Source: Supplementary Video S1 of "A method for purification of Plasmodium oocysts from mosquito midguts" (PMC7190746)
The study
The authors dissect midguts from Anopheles gambiae mosquitoes infected with the rodent malaria parasite Plasmodium berghei, treat them with trypsin and pipetting to separate the oocysts from the gut tissue, and test the state of the oocysts and of the sporozoites formed inside them.

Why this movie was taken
It is a live check on sporozoites from purified oocysts. The parasites are the orp2(−) mutant, which forms sporozoites that do not leave the oocyst by themselves, so old oocysts stay closed. Midguts were collected 24 days after the blood meal, oocysts were purified, and sporozoites were released mechanically; the methods describe squeezing with a pestle in RPMI medium. The movie is a single greyscale transmitted-light view with no fluorescent marker shown. The printed clock runs from 0 to about 1 min 39 s over 100 frames, so about 1 s per frame. Scale bar 50 µm.

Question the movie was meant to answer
Do sporozoites released from purified oocysts move or not, and if they do, what form does the movement take?

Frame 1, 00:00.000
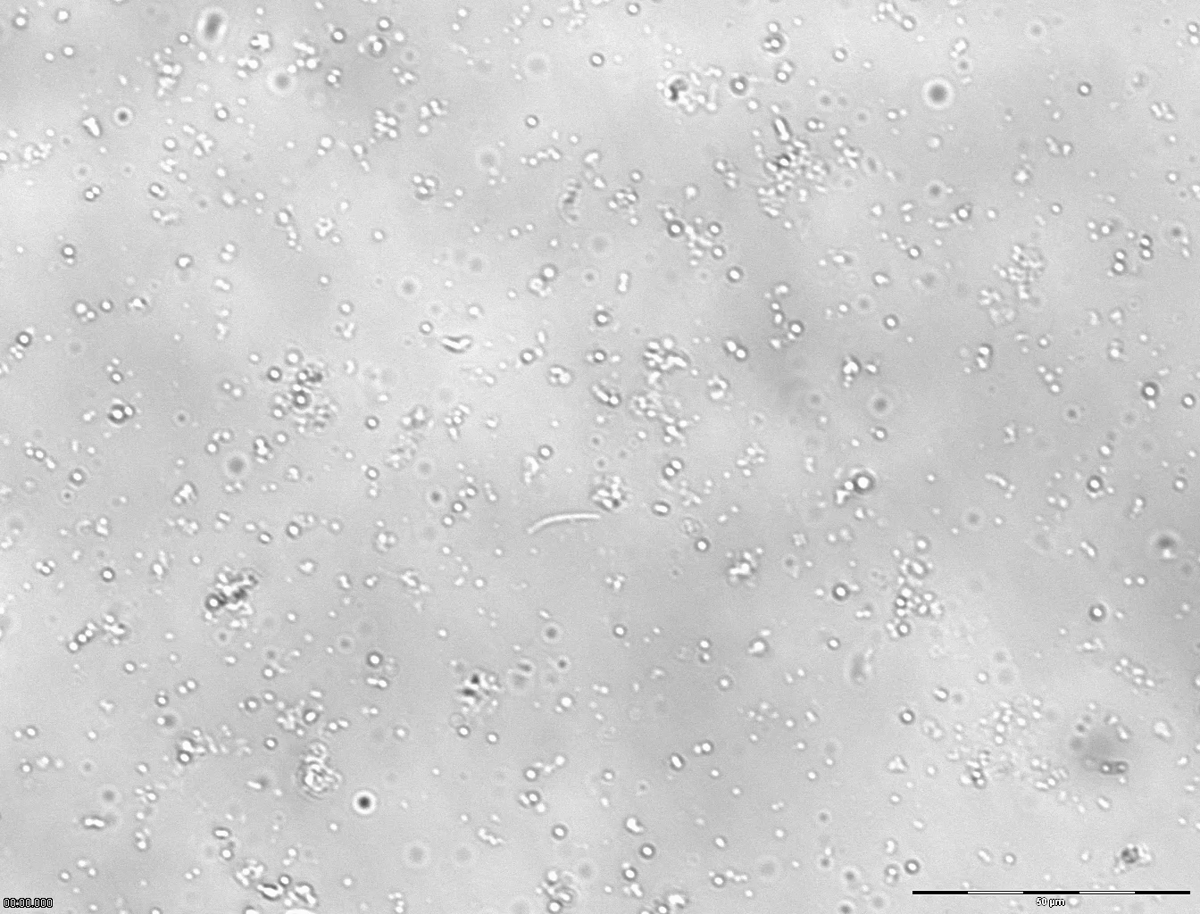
The subject is the Plasmodium sporozoite, the slender stage that buds inside an oocyst on the mosquito gut and normally breaks out to reach the salivary glands. In other work, sporozoites glide without changing shape much: micronemes at the front end secrete TRAP-family adhesins, and an actin-myosin motor beneath the plasma membrane drives them rearward against the substrate. The cell's curvature, supported by its pellicle and microtubules, tends to turn gliding on a flat surface into circles. Oocyst sporozoites usually glide less well than those from salivary glands. Here the orp2(−) parasites could not leave by themselves, so crushing replaces egress, and the test is whether they still have a working motor after long confinement and purification.

One clear sporozoite lies near the centre, an intact, smooth, shallow arc about 13 µm long, with one end close to a granular clump. Its shape suggests it survived the pestle, but the front end cannot be identified. Around it are many granules and clusters, probably contents of broken oocysts and leftover gut material. A single frame cannot show motility; later frames must separate gliding along the cell's own curve from bending, swinging about an attached end, or passive drift shared with the granules.

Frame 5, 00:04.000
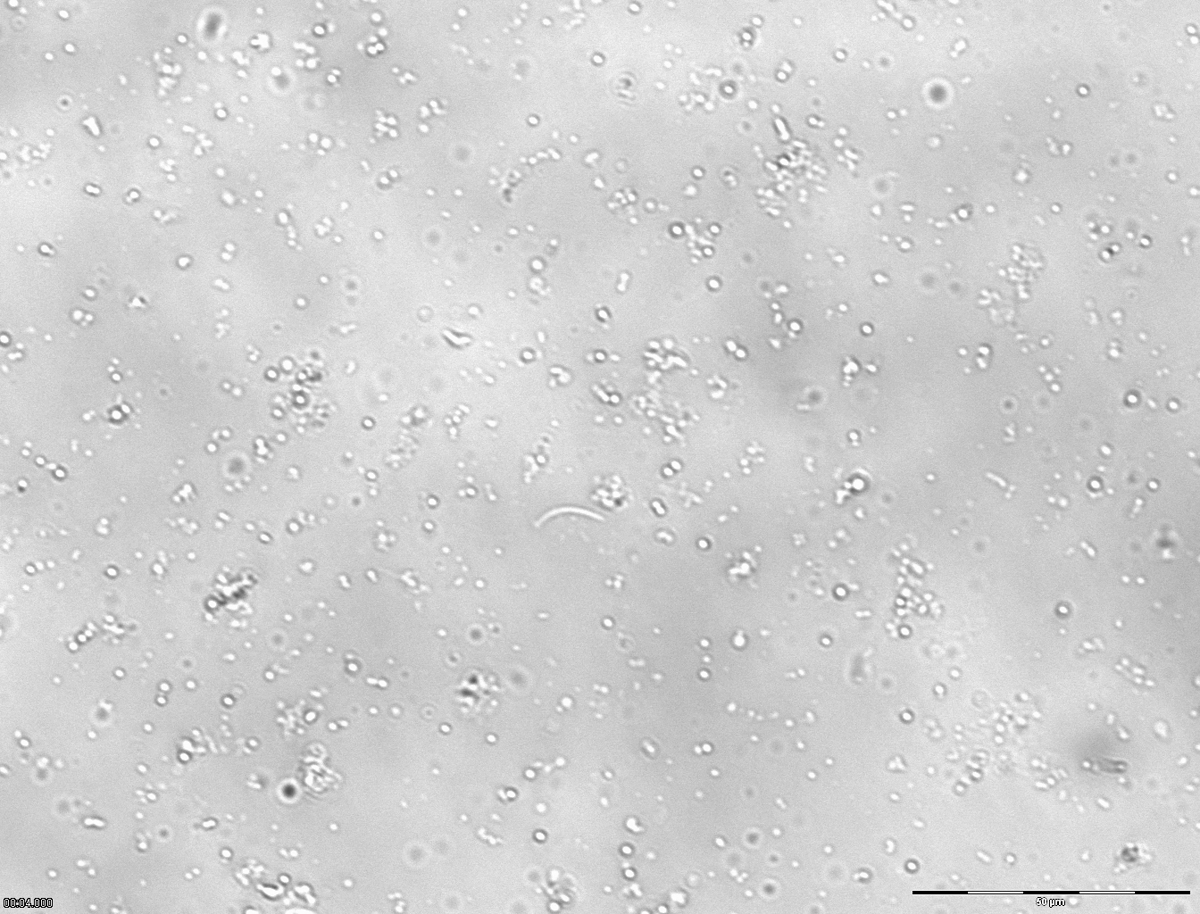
The sporozoite bends over these four seconds. It holds nearly still for about two seconds, then its shallow arc deepens and its ends draw slightly closer, while its contour stays about 13 µm long. This probably means force is acting on a flexible, living cell: its own actin-myosin motor could pull against uneven adhesions, so that the pellicle and microtubules flex before the body advances. A curved cell rolling about its long axis could also look more bent, although the shortened distance between its ends makes real flexing more likely.

The cell also shifts by only about 1 µm, toward the neighbouring clump, while several loose granules are carried the opposite way, one by more than 10 µm. Simple drift therefore does not explain its behaviour, and it is probably held on or near the substrate, perhaps by contact with the clump. So far this is bending with little net travel, not established gliding.

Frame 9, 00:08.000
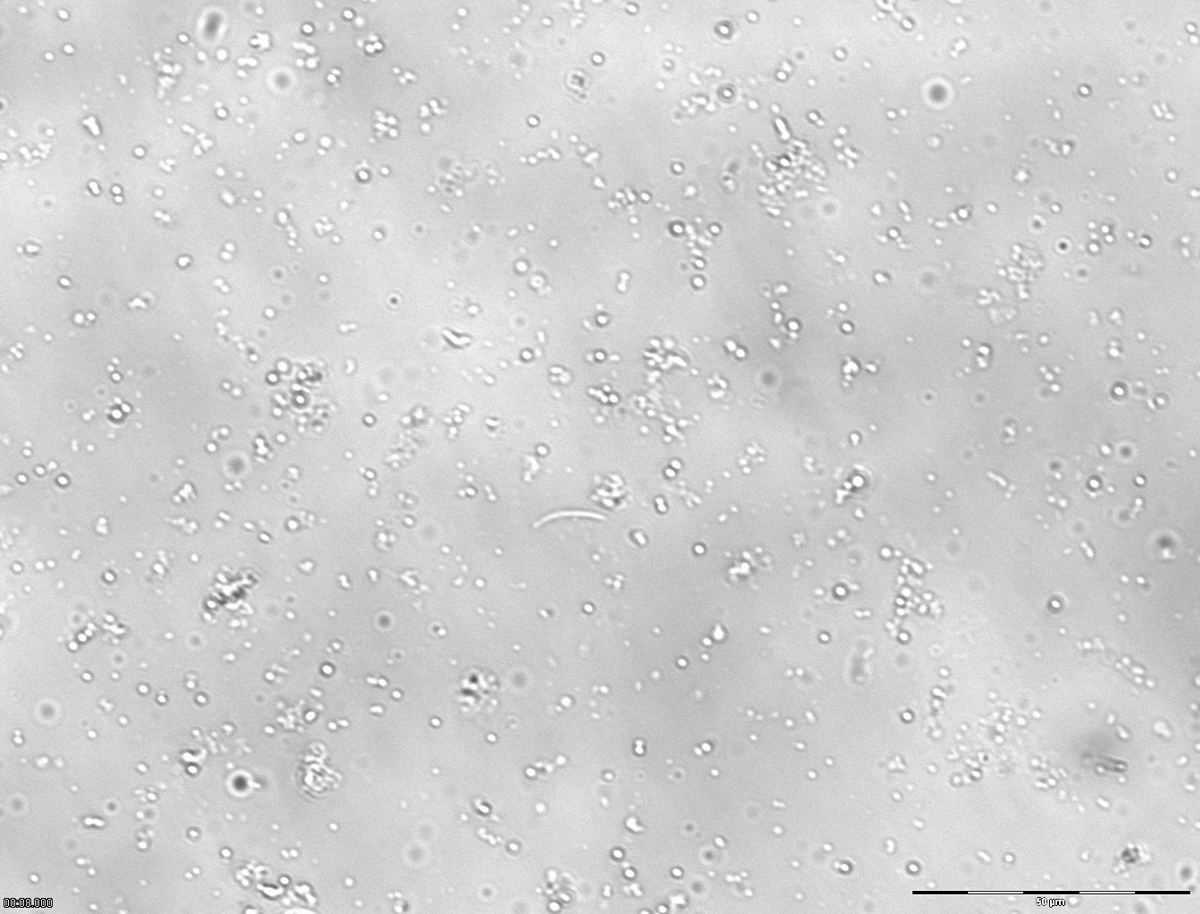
The sporozoite springs open again, reversing most of its earlier bend, and rocks slightly in place. Most of the recovery takes only about one second: the middle drops by roughly 1 µm, the ends move apart by nearly 1 µm, and the cell eases about 1 µm downstream. Over the next two seconds it shifts just over 1 µm back upstream, then begins to slip again, so it finishes close to where it began and there is still no gliding.

A bend that forms and relaxes in place could mean that motor tension built up against an adhesion and was then released, letting the elastic pellicle and microtubules recover their resting curve. The ends separate as the arc flattens while the contour keeps its length, which fits real flexing better than a stiff curved cell rolling about its long axis.

Loose bodies keep drifting the same way, one by about 9 µm, while the sporozoite stays put. It is therefore probably held to the substrate or the clump. Its small upstream shift could be a weak motor stroke, or a tethered cell rebounding as flow rocks it.

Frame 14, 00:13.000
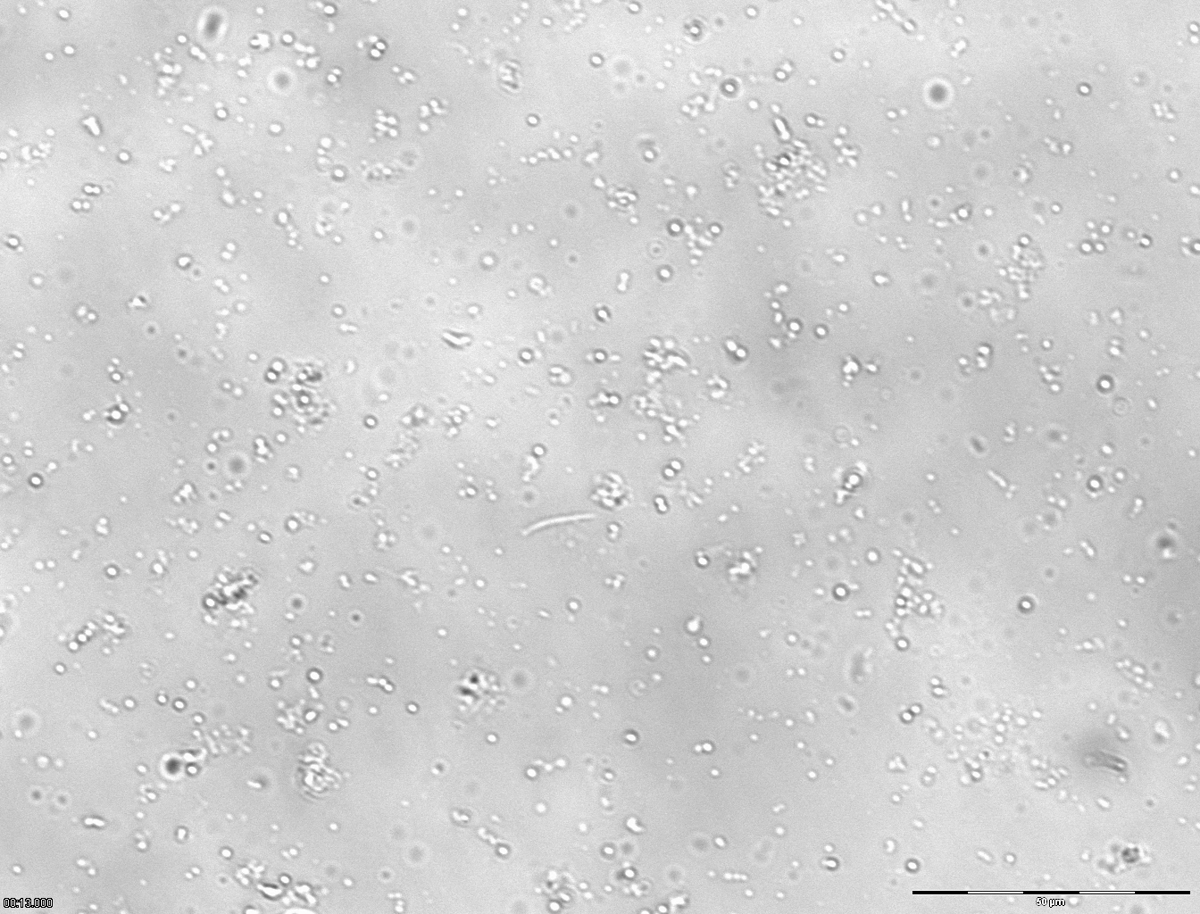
The sporozoite now makes its largest change of position so far, in a short slip rather than a sustained glide. Within about two seconds it moves roughly 2 µm, mostly lengthwise and away from the neighbouring clump, as its arc flattens and the cell tilts slightly. It then stays almost still for three seconds, keeping its length. The clump does not move, so it is not holding the cell rigidly, as I had suggested it might.

Known gliding runs at about 1–3 µm/s, so a brief pull by the actin-myosin motor that then stalls on a firm adhesion would fit. But the slip goes in the direction the loose bodies drift, one of them by about 12 µm over the interval, so an adhesion may simply have let go and let the flow drag the cell. The pause afterward, while that drift continues, suggests that it is held again. Movement against the drift for more than a second or two, or around its own curve, would be stronger evidence for the motor.

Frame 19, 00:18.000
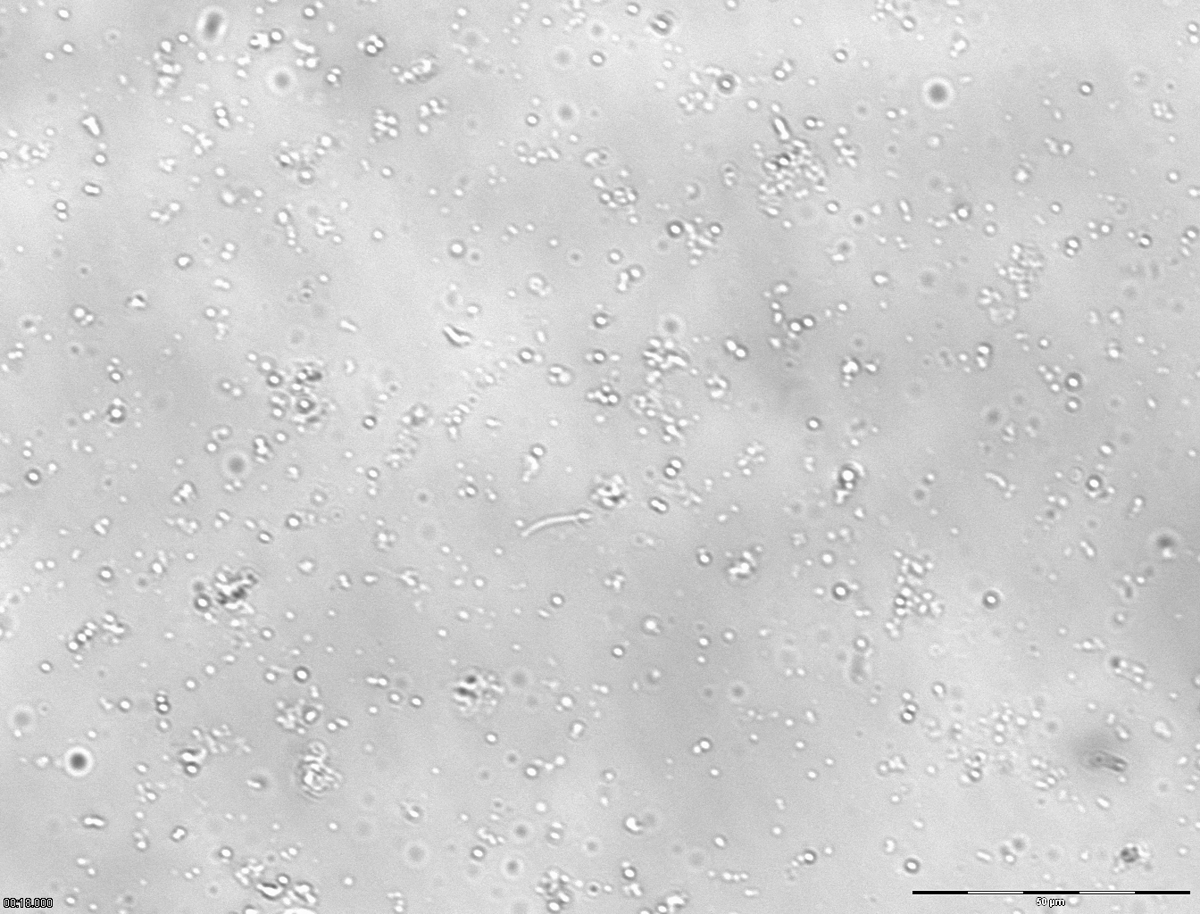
The sporozoite stays anchored and does not glide. Over five seconds both ends remain within about 1 µm of where they were, with the trailing slip not repeated, and its arc deepens only slightly, mostly near the end of the interval. One end now looks knobbed, but probably because a small granule that lay beside it has drifted onto or over it, so this need not be swelling of the cell.

The flow has not stopped: loose bodies near the cell's focal plane travel about 5–7 µm, and one out-of-focus sphere, probably higher in the fluid, about 17 µm. Holding still against that drag strengthens the case for attachment, probably through surface adhesins, although nonspecific sticking would also hold it. Attachment alone says little about the motor; the slight bend could be weak pulling or the granule and flow pushing on a flexible body. The earlier slip therefore remains unproven as active movement.

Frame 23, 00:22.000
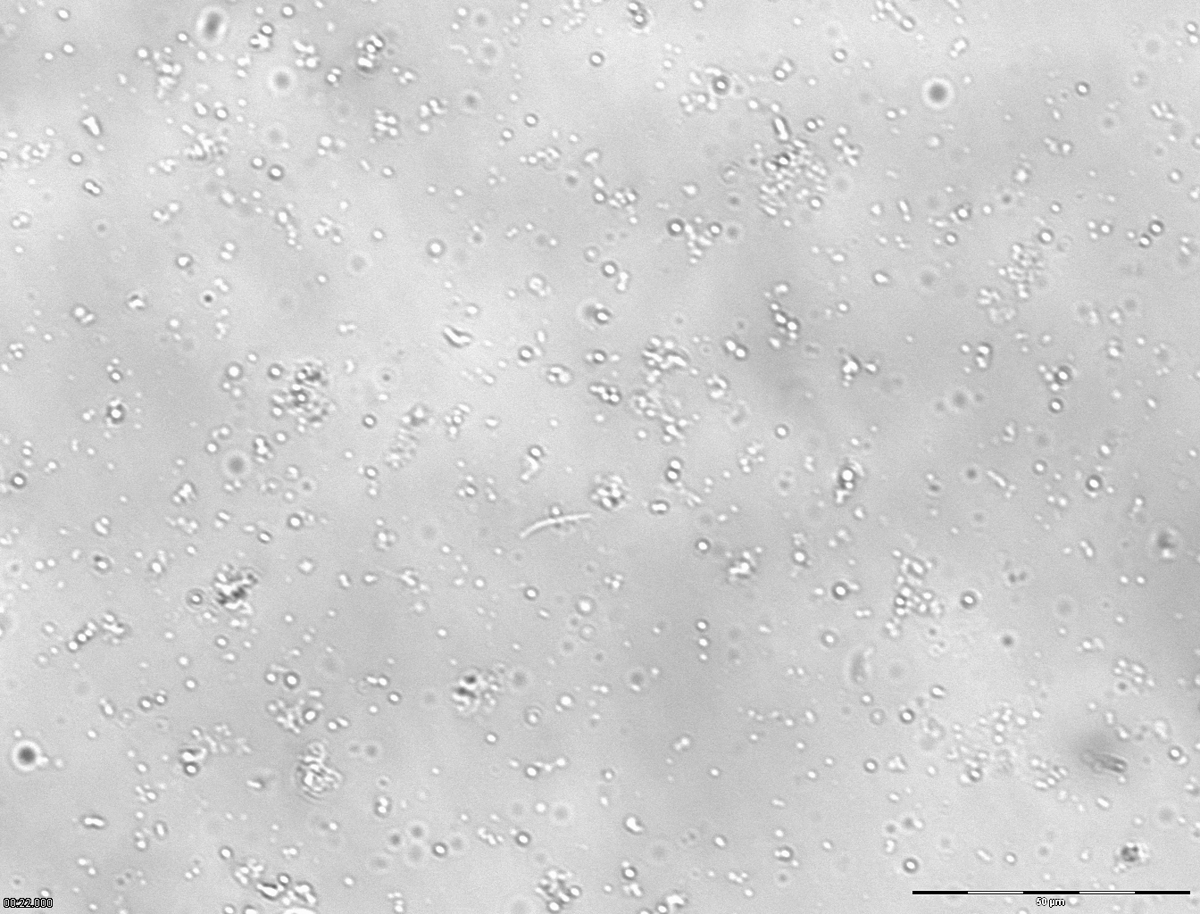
The sporozoite remains held in place and shows no gliding: over four seconds both ends stay within about half a micrometre of their earlier positions and its curve barely changes. The small granule at the end beside the clump has moved about 5 µm to near mid-body, leaving that end slender again. This supports the earlier reading that the knob was a granule, not swelling of the cell.

In other work, the gliding motor can carry adhesin-bound particles rearward along a sporozoite's surface. Such transport could explain this movement, but the granule travels in the direction of the flow, at about 1.4 µm/s, and nearby loose granules cover a similar 4–5 µm. It was therefore probably washed past or over the cell, without necessarily binding to it. The cell's failure to follow again favours attachment, whether specific or not, but its motor remains untested by this passage.

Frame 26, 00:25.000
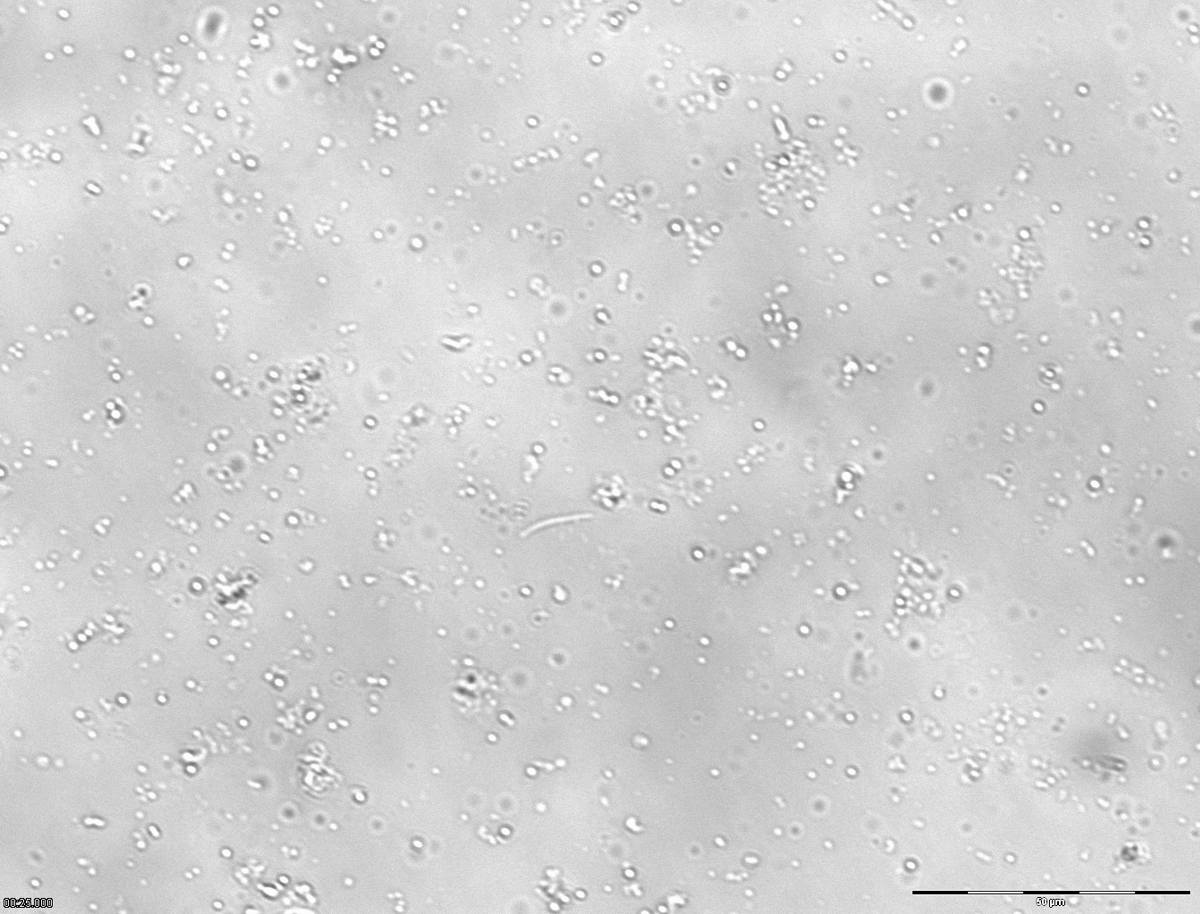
The sporozoite stays attached and does not glide. Over three seconds both ends remain within roughly half a micrometre of where they were and the shallow arc keeps its curvature, so the cell neither advances along its curve nor bends noticeably. The granule at mid-body is no longer there, leaving a smooth, slender outline. It therefore was not lastingly bound to the cell, which supports the earlier view that it was washed past rather than carried by surface adhesins linked to the motor.

Loose bodies still drift about 2–4 µm, so the cell is still resisting flow. However, many granular clumps, including the one beside it, also stay put. These presumably lack sporozoite adhesins, so the surface can hold material nonspecifically, and staying put is weaker evidence for adhesin-based attachment than I suggested earlier. The motor may be idle, or stalled on firm contacts; a pause this short cannot tell these apart or show that the cell is dead.

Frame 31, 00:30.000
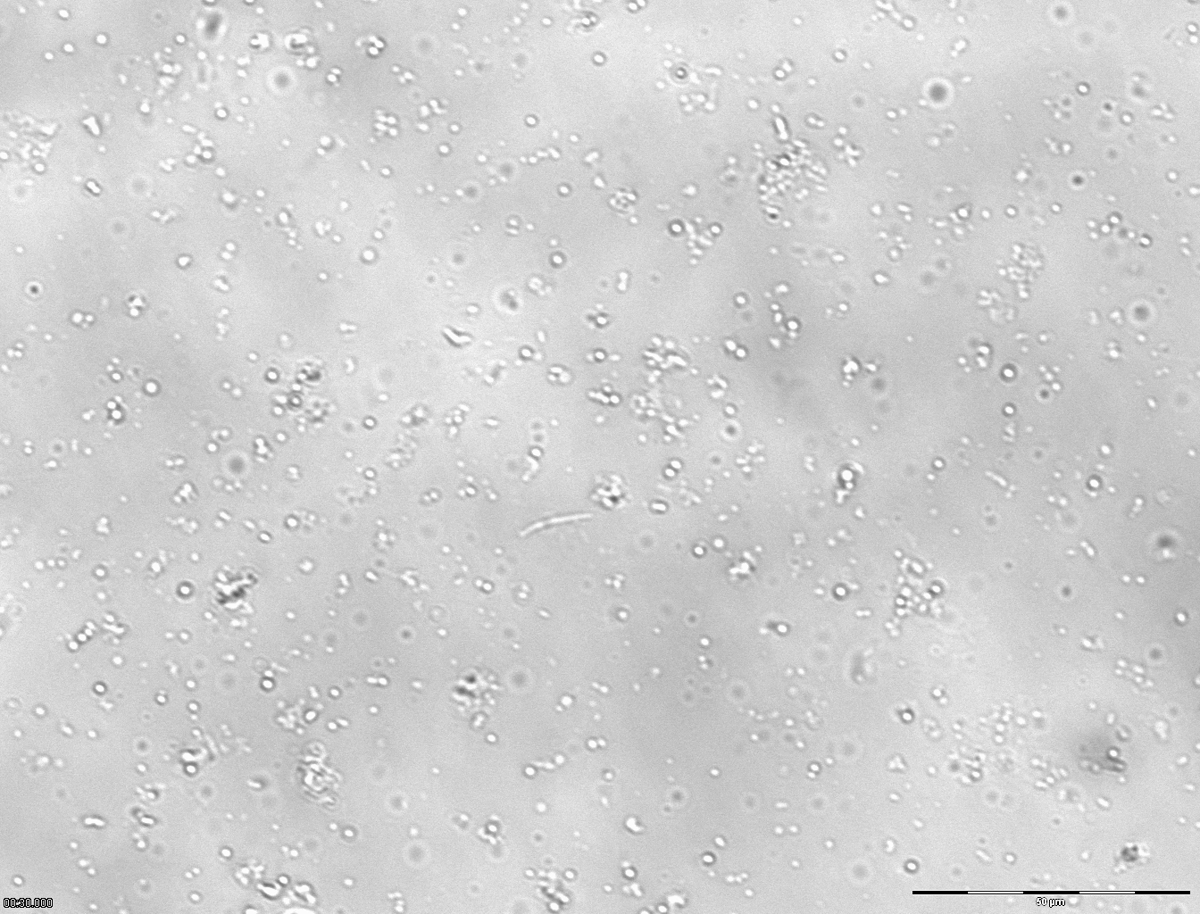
The sporozoite stays attached and does not glide. Over five seconds both ends hold within about half a micrometre and its shallow arc is essentially unchanged, while a small granule cluster just beyond the end away from the neighbouring clump is swept roughly 10 µm in the drift direction. A small mark near mid-body, present only at the end of the interval, is probably another granule passing over or touching the cell, not a constriction.

A short bent body about 6 µm long, up and away from the sporozoite's free end, changes its outline while staying in place. It is probably debris rocking or rolling at a point of contact. If so, the flow alone can change the apparent shape of a held object, which weakens the case that the sporozoite's early bending was motor-driven. The cell has now been nearly still for over ten seconds despite steady flow, so a motor that is idle, stalled or inactive all remain possible.

